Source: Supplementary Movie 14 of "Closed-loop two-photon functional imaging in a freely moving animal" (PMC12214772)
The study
The authors build a two-photon microscope that tracks one neuron in an unrestrained Drosophila larva while imaging the surrounding nervous system, and compare neural activity with behaviour.

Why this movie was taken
It illustrates how posture is annotated. It is a single-panel greyscale infrared view of a larva on an agarose-coated coverslip, its ventral side towards the objective above, filmed by a camera beneath the stage. No fluorescent reporter is shown. The neural network SLEAP was used to label five features: the tip of the head, the left and right trachea, a gut feature, and the image artefact made by the scanning laser spot (roughly the position of the brain). Coloured dots and joining lines are the labels; the colour code is not given, and not every label need be present in every frame. The stage moves to follow the tracked neuron, so position in the frame is not position on the agarose. Genotype, larval stage, frame rate and scale are not stated for this movie.

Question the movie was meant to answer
How do the labelled body points follow the larva, and what posture and movements does it show over time?

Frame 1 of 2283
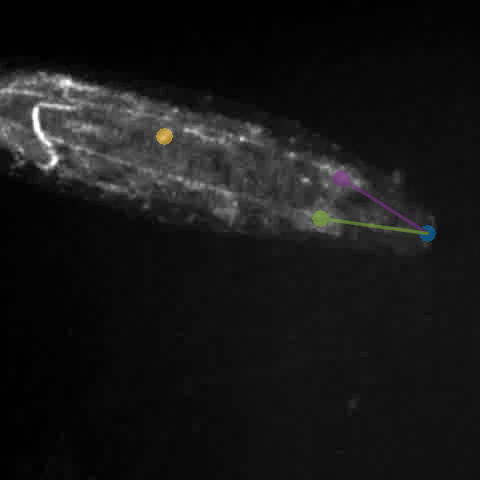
The system is a Drosophila larva, a soft tube of segmented body-wall muscle around pressurised haemolymph, with the gut, the air-filled tracheae and the central nervous system inside. In larvae generally, motor circuits in the ventral nerve cord drive muscle contraction segment by segment. Waves running from tail to head produce forward crawling, head-to-tail waves produce backward crawling, and one-sided contraction of the anterior segments bends the head. The experiment tracks posture so that such movements can be compared with neural activity; this infrared view reports anatomy, not neuronal firing.

The larva now holds its front end nearly straight and extended, narrowing to the labelled head tip, with no marked bend to either side. Two labels joined to the tip flank the midline behind the head, where the paired tracheae would be expected. With the ventral side facing the objective, the camera below sees the dorsal side, where the main tracheal trunks run; these probably make some of the bright lengthwise lines, since air-filled tubes scatter light strongly. The unlinked mid-body label could be the gut feature or the laser spot, and the brilliant curved structure farther back could be gut or trachea. The tail lies out of view, and one frame cannot distinguish a pause from mid-stride.

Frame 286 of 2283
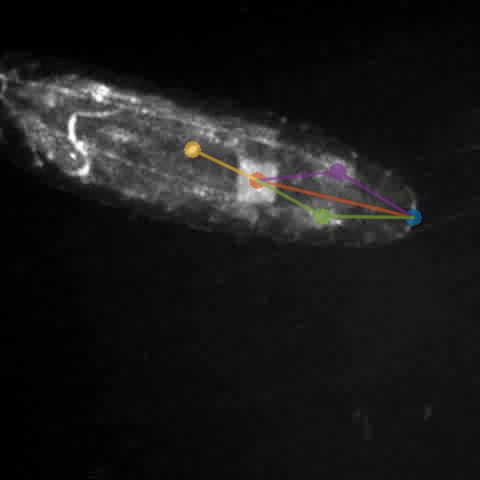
The larva keeps its straight posture, stays still at first, and then begins to crawl backward. For about the first 100 frames nothing moves; the rear then draws in briefly and relaxes without shifting the animal, perhaps an aborted contraction. From about frame 140 the head pulls back three times, becoming blunter, and each time background particles, presumed fixed on the agarose, slide headward past the brain region. The brain has therefore retreated by roughly a seventh of a body length. Between head retractions the trunk shortens, drawing the gut landmark about a third closer to the laser spot than at the start.

A narrowed, brighter band of body wall starts just behind the brain and moves tailward in each completed stride. Longitudinal muscles are probably contracting in successive segments from head to tail; in other larvae this order drives backward crawling (PMC4637366). The near-equal tracheal labels on either side argue against a turn. Now that the laser spot appears as a separate square, the earlier unlinked mid-body label is most likely the gut.

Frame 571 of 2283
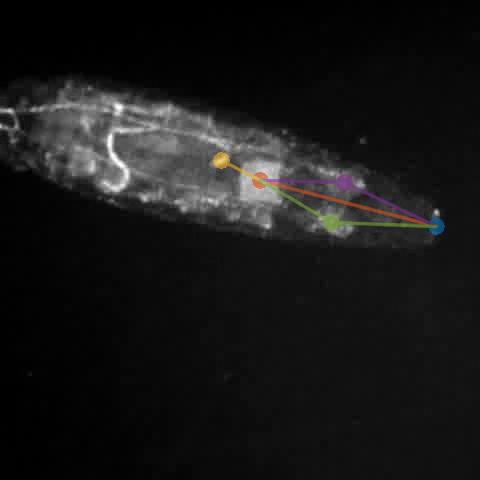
The larva goes on crawling backward, with a pause between strides. The head retracts again near frame 370, and the brain region steps back relative to the background particles. The body then drifts slightly forward while head and trunk stretch to their longest, and the gut landmark moves back from the laser spot to roughly twice its final distance. Two quicker strides follow, near frames 495 and 540; in the larger one the brain retreats by about a tenth of a body length. The net retreat over the interval is nearly a fifth of a body length.

Both late strides begin with the head pulling in, then the trunk shortens and the gut and bright curved structure move toward the brain together. Longitudinal muscles are probably contracting first at the head and later in the trunk. The repetition rules out a single hunch. The tracheal labels stay nearly even, arguing against a turn.

The curved structure now appears continuous with a lengthwise tube near the tail, which favours a tracheal branch over gut.

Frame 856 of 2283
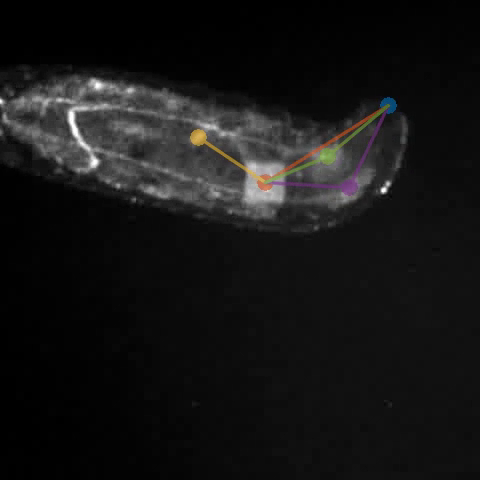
The larva makes several more backward strides, with one small head bend near the start and a sharp one at the end. The head pulls back five times, at about frames 590, 675, 730, 780 and 835, and the brain region retreats at each, in all by about a third of a body length relative to background particles. After each of the first four, the trunk shortens and re-lengthens, and a narrowed band of body wall runs tailward from behind the brain. Gut-to-laser spacing grows while the head is short, so the viscera probably shift tailward with the head.

The first bend, near frame 600, turns the head about 25° toward one flank and is soon undone. The final one folds it about 50° toward the opposite flank, its inner side concave and its outer side stretched, while the trunk stays straight. Both begin as the head pulls back; anterior muscles on the inner side are probably contracting harder. In other larvae, left-right asymmetry accompanies backward waves far more often than forward ones (PMC4637366).

The two tracheal labels have exchanged flanks. The curved structure keeps its orientation, so label swapping is more likely than a whole-body roll. That structure now seems to bridge two lengthwise tubes.

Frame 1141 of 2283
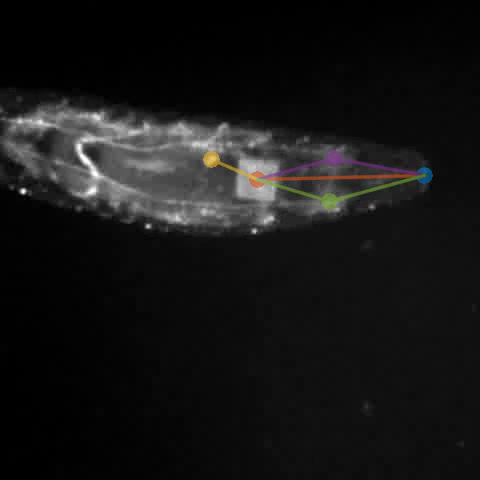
The larva alternates backward strides with head sweeps. As it straightens from the earlier bend the brain region surges forward by about a tenth of a body length, then three head retractions, near frames 920, 970 and 1020, carry it back again. During the third the head folds sharply toward the opposite flank, then re-extends and straightens as the body recoils forward slightly. A further retraction near 1120 brings a brief bend of about 50° back toward the first flank, already gone by the end. The trunk has then shortened, bringing the gut about 40% closer to the laser spot than at the start.

Anterior body-wall muscles on one side, then the other, are probably contracting more strongly. Both new bends begin as the head pulls back and the brain steps tailward, so bending seems tied to the start of a backward stride. In other larvae, opposite sweeps can compare cues on the two sides; here neither bend has become a lasting turn.

The curved structure folds into a zigzag with each trunk shortening and opens with lengthening, as expected of a slack tracheal connection. The tracheal labels quickly regain their original flanks without body rotation, supporting the earlier label-swap interpretation.

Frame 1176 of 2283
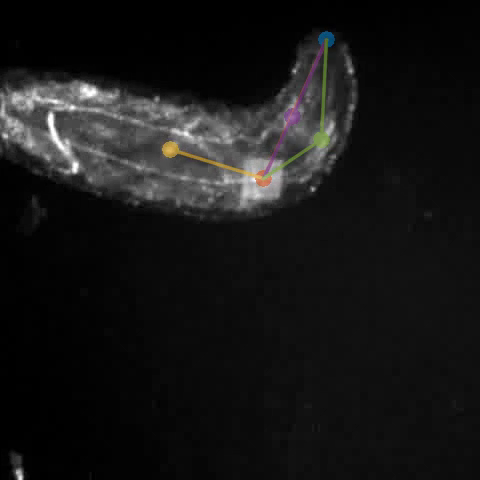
The larva finishes its shortening phase, re-lengthens its trunk, and then sweeps its head. The gut landmark stays close to the laser spot briefly, then moves back until their separation has nearly doubled, while the head remains straight and extended. The presumed tracheal connection unfolds from its zigzag into a smooth curve over the same period, consistent with posterior longitudinal muscles relaxing. The brain region keeps slipping backward past the background particles, by somewhat under a tenth of a body length. Only then does the front end fold, quickly, until it points steeply sideways from the trunk.

The bend begins just ahead of the brain region. The path through the inner tracheal label shortens by about a tenth, while the outer one hardly changes, as expected if anterior muscles contract on the concave side and the opposite wall is held or stretched by internal pressure. Both tracheal labels keep their flanks, and the posterior anatomy shows no roll.

This fifth bend, like the four before it, starts as the head draws back during retreat, strengthening the link between sweeps and backward strides. The trunk has not yet realigned with the head, so a turn remains unproven.

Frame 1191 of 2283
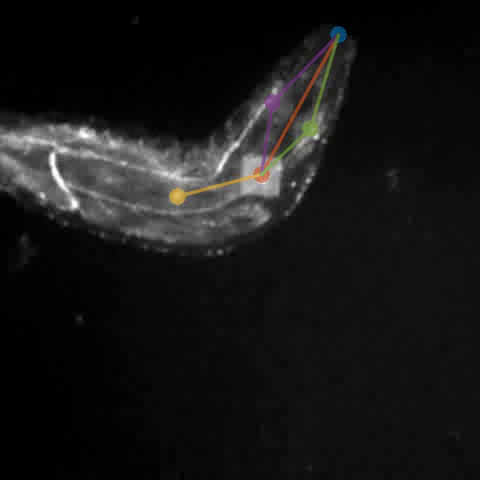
The larva stops retreating and starts forward along its bent head. The curled head straightens first, while still pointing to the same flank; then the segments around and just behind the brain swing into line with it. The sharpest fold shifts from ahead of the laser spot to just behind it, and the angle between head and gut axis drops from about 80° to under 50°.

Anterior muscles on the inner side are probably relaxing while those farther back take over. The inner tracheal path regains roughly the tenth it had lost, and its wavy tube pulls straight; the outer path hardly changes. The gut moves slightly nearer the brain only late, and the presumed tracheal connection stays unfolded, so no full trunk shortening has begun.

A background particle shifts along with the rear trunk; if it lies on the agarose, the rear is holding its ground while the brain advances by nearly a tenth of a body length in the new direction. This ends the backward steps seen until now and favours a turn over a mere head sweep, although the rear has not realigned.

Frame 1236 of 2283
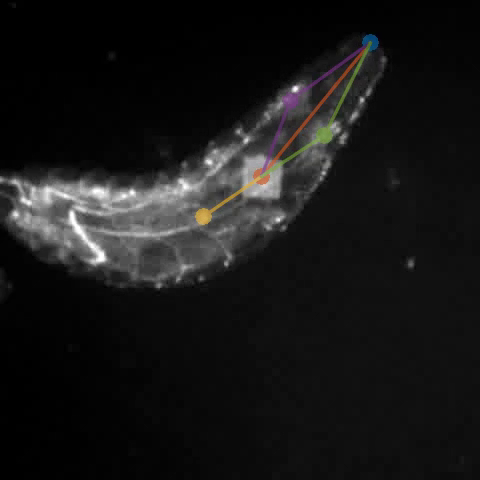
The larva converts its local fold into a whole-body arc and begins pulling its rear along. The trunk first shortens briefly, lengthens again, then shortens quickly at the end: the gut landmark and the presumed tracheal connection make each excursion together, so this is tissue movement, not label jitter. The head-to-gut-axis angle falls from about 47° to 16°, mostly early and in the final rush, and the inner trachea's kink opens into a smooth curve.

One-sided contraction is probably spreading through more posterior segments while rear longitudinal muscles shorten. Relative to presumed agarose particles, the brain advances in the new direction during the rush and the rear, previously holding ground, moves forward too. This further favours a turn with a forward stride starting before the body has realigned.

The tracheal trunks now lie nearer the concave side, exposing fine branches and rounded tissue on the outer flank. The trunks may be pulled inward, or the trunk may be rolling slightly.

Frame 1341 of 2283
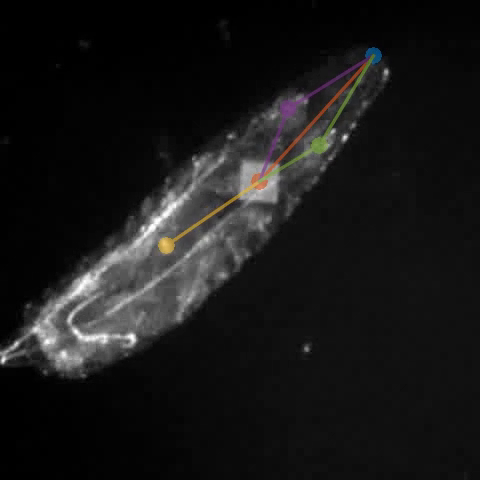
The larva completes the turn: its rear swings into line behind the head while it crawls off on the new heading. The head keeps almost the same direction, but the rear trunk rotates by roughly 35–40°, turning the arc into a nearly straight body. The labels barely record this, as the gut landmark lies too far forward. Relative to a particle presumed fixed on the agarose, the brain region advances by about a fifth of a body length and the rear follows, so the earlier doubt about whether a turn occurred is largely resolved.

The trunk lengthens and shortens three times, about 28 frames apart, then lengthens again, with the gut and bright curved structure moving together. The rhythm is quicker than in the earlier backward strides, which took about 50–80 frames each. Repeated posterior muscle contractions probably drag the rear along the path set by the head; in other larvae, forward peristaltic waves realign the rear segments in this way (PMC3156121).

The tracheal trunks stay offset toward the formerly concave side after straightening, favouring a slight roll. The curved structure's outer end now looks like a free hook, weakening the earlier idea that it bridges the trunks.

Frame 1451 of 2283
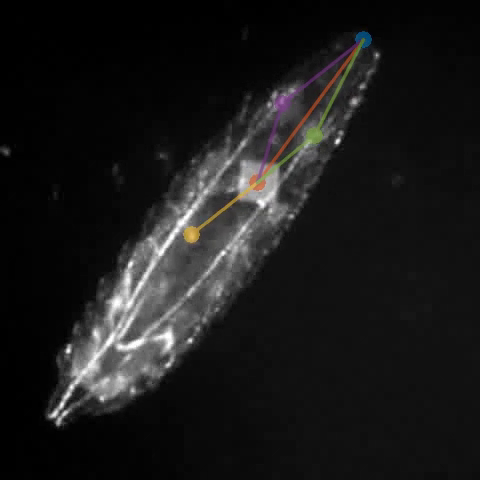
The larva settles into straight forward crawling on its new heading. Against a particle presumed fixed on the agarose, the brain region advances by nearly a third of a body length, and the rear follows. The trunk shortens and re-lengthens about every 28 frames, ending on a fourth shortening that brings the gut landmark about 25% closer to the laser spot than at the start. The head stays extended without bending. In one of these strides, near frame 1420, the tail draws in and rounds off and the tracheal trunks kink in the rear, so rear longitudinal muscles are probably contracting with similar drive on both sides, as in forward crawling.

The rear axis swings another 10–15° into line with the head, so the turn was not quite complete earlier. The tracheal trunks also leave the formerly concave margin and become more central at mid-body, suggesting that the slight roll is easing. They converge on paired tips at the tail, as expected of posterior spiracles.

The curved structure crumples again with the last shortening. Its outer end now seems to fold backward, so calling it a free hook was premature.

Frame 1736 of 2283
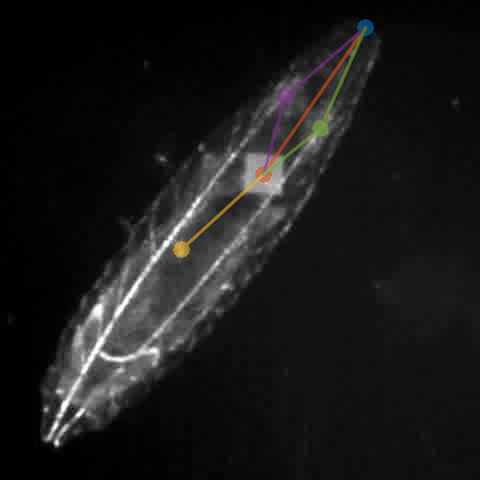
The larva keeps crawling straight forward, with eight trunk cycles at intervals of about 28–40 frames and an advance of roughly six-tenths of a body length past the background particles. One contraction is unusually strong: near frame 1541 the posterior end draws in, rounds off and stays drawn in for about 20 frames, the tracheal trunks buckle sharply near the tail, and the brain-to-spiracle distance drops by about 10%. The buckles then appear farther forward, just behind the brain, before the trunks straighten and the tail tapers again. Longitudinal muscles are probably contracting from rear to front, a forward wave; narrowed bands of body wall move the same way in later strides of the interval. The head does not bend.

The gut landmark is closest to the laser spot when the tail is first drawn in, and it tends to be so across strides. This fits the gut moving forward with the tail, although it drifts back while the strong contraction is still held. Models of larval crawling likewise treat head and tail as moving together in a piston phase (PMC9199175).

While the rear is drawn in, the curved structure meets both trunks. This revives the transverse tracheal connection; the apparent hook is probably slack that folds past the farther trunk.

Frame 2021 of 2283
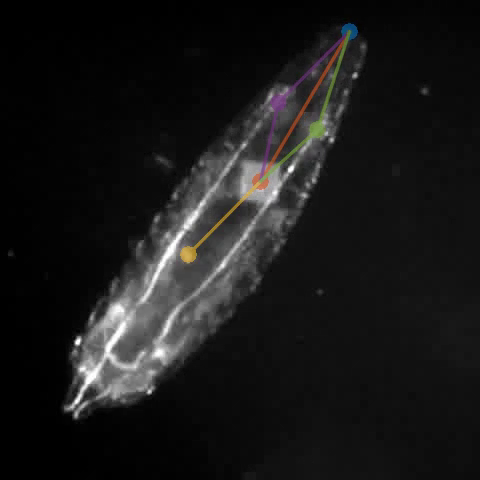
The larva keeps crawling straight forward, more slowly, through seven trunk cycles spaced about 40–56 frames apart. Several background particles, presumed fixed on the agarose, stream tailward along the body axis, so the brain region has advanced by nearly half a body length.

In successive strides the body wall narrows first near the tail and then farther forward up to the brain, and kinks in the tracheal trunks appear at the rear before straightening. The head jumps forward briefly at the end of a cycle and then settles back, while the gut landmark moves nearer the laser spot and away again. Finally the rear draws in sharply, cutting brain-to-spiracle distance by about 12% from the start, and both trunks buckle while the head stays extended. This is probably longitudinal contraction in rear segments, then farther forward, as in a forward wave, with similar drive on both sides because no bend develops.

The curved structure briefly joins the farther trunk smoothly, strengthening the transverse tracheal connection; the hook is more likely that trunk's own bend toward its spiracle than slack, as suggested earlier.

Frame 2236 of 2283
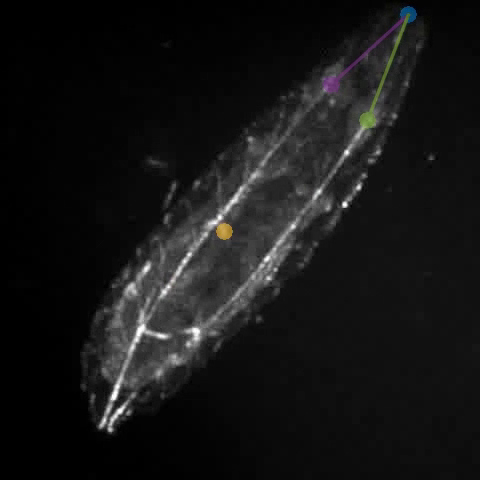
The larva completes more forward strides, again faster at about 28–32 frames each, then stops advancing. The tracheal trunks, buckled near the tail at the start, straighten there while kinks appear nearer the brain, and in each stride the gut landmark draws closer to the laser spot and then moves away. Longitudinal muscles are probably still contracting in successive segments from rear to front, although individual segments are not resolved.

Near frame 2173 the laser spot slips tailward along the larva: head-to-spot spacing rises by about a fifth while head-to-gut spacing stays within its usual range. Tracking of the neuron has probably been lost, so spot-based distances no longer report posture. By frame 2201 the square artefact and its label vanish, the background particles stay put, and the gut label twice flicks away from its landmark. With this fixed reference, the tail holds nearly still while the head advances by about a tenth of a body length, stretching the larva to its longest in this interval.

The curved structure joins both trunks smoothly at several moments, making the transverse tracheal connection convincing.

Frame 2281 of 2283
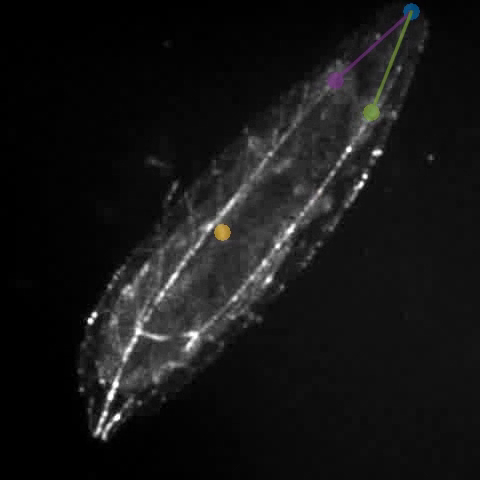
The larva pauses between strides, staying straight and slowly lengthening without crawling on. Measured against background particles that hold still in the frame, the head tip creeps forward by about 1% of body length while the paired spiracle tips slide back by about 2%. The gut landmark barely moves, apart from one moment when its label flicks to the opposite trachea and returns, so the body stretches about its middle by roughly 3% in all. Both the slow, steady pace and the backward slip of the tail argue against a new forward stride, in which the tail would be drawn forward.

Longitudinal muscles in both halves are probably relaxing, letting body-wall tension and internal fluid pressure extend the animal. The tracheal trunks stay unbuckled, and the tracheal labels move forward with the head on both sides, so there is no sign of a contraction or bend. The transverse connection keeps a dim gap at its centre, so its two arms may only meet there, out of focus or through a narrower tube. Why crawling stopped cannot be told from posture alone.

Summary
The Drosophila larva moves by contracting segmented body-wall muscle around pressurised fluid, with gut and tracheae shifting inside. Infrared contrast shows this anatomy and not neural activity. Frame rate is unknown, so times are frame numbers; direction of travel comes from background particles presumed fixed on the agarose.

The larva is still until about 140, then crawls backward until about 1177, retreating by most of a body length. The head pulls back first in each stride, and a band of contraction runs tailward. Five head bends interrupt this retreat, near 600, 856, 1040, 1129 and 1173. The last becomes a turn: the larva reverses to forward movement, the fold moves back past the brain by 1191, the body forms an arc by 1236, and the rear aligns by about 1341–1451. The body axis has then rotated roughly 70°. One-sided anterior contraction, later spreading rearward, is the probable cause.

Forward strides, with contraction running from rear to front, carry the larva about two body lengths until about 2200. By 2281 it has paused and extended slightly, probably through muscle relaxation.

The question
The movie answers the question well for the front of the body. The head and tracheal labels follow extension (1, 1736), sharp bends (856, 1176) and the turn (1191–1236). Gut-to-laser spacing follows each stride while the spot stays on the brain, but it gives neither direction of travel nor wave direction: these need the background and the unlabelled body wall. The labels fail in five ways: the tracheal labels exchange flanks briefly at 856 without body rotation; the gut label jumps for moments, as at 1401, 2205 and 2253; the spot label is absent at 1 and after 2200; the spot slips off the brain near 2173; and no label reports the rear, so tail contraction (1421, 1541, 2021) and rear realignment (1341) had to be read from unlabelled anatomy. Individual segments are not resolved, and links to neural activity cannot be judged.

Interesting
1. All five head bends began while the head pulled back during retreat, and none developed in more than twenty later forward strides. Bending and backward-wave circuits may be coupled at the anterior segments; in other larvae asymmetry accompanies 63% of backward but 11% of forward waves (PMC4637366). Confidence is moderate for the pattern, low for the cause, with one animal. Measuring sweep onset against stride phase in many larvae, then silencing candidate interneurons, would test this.

2. Backward strides took about 50–80 frames and forward ones mostly 28–56, as in other larvae, where backward cycles are longer (1.79 against 0.98 s, PMC4637366). The gut tended to move forward as the tail drew in, and away from the brain as the head retracted, so it may slide inside the body wall like a piston in both directions. Confidence is moderate for timing, low for mechanism, because gut-label errors occur. Fluorescent gut and muscle markers, imaged together at higher speed, would test it.

3. The presumed transverse tracheal connection near the tail crumples and opens with trunk length, suggesting slack that lets an air tube tolerate crawling strain. Confidence is moderate for the folding and low for the function. Labelling tracheal cells and cuticle, then imaging mutants with altered tube length, would test it.

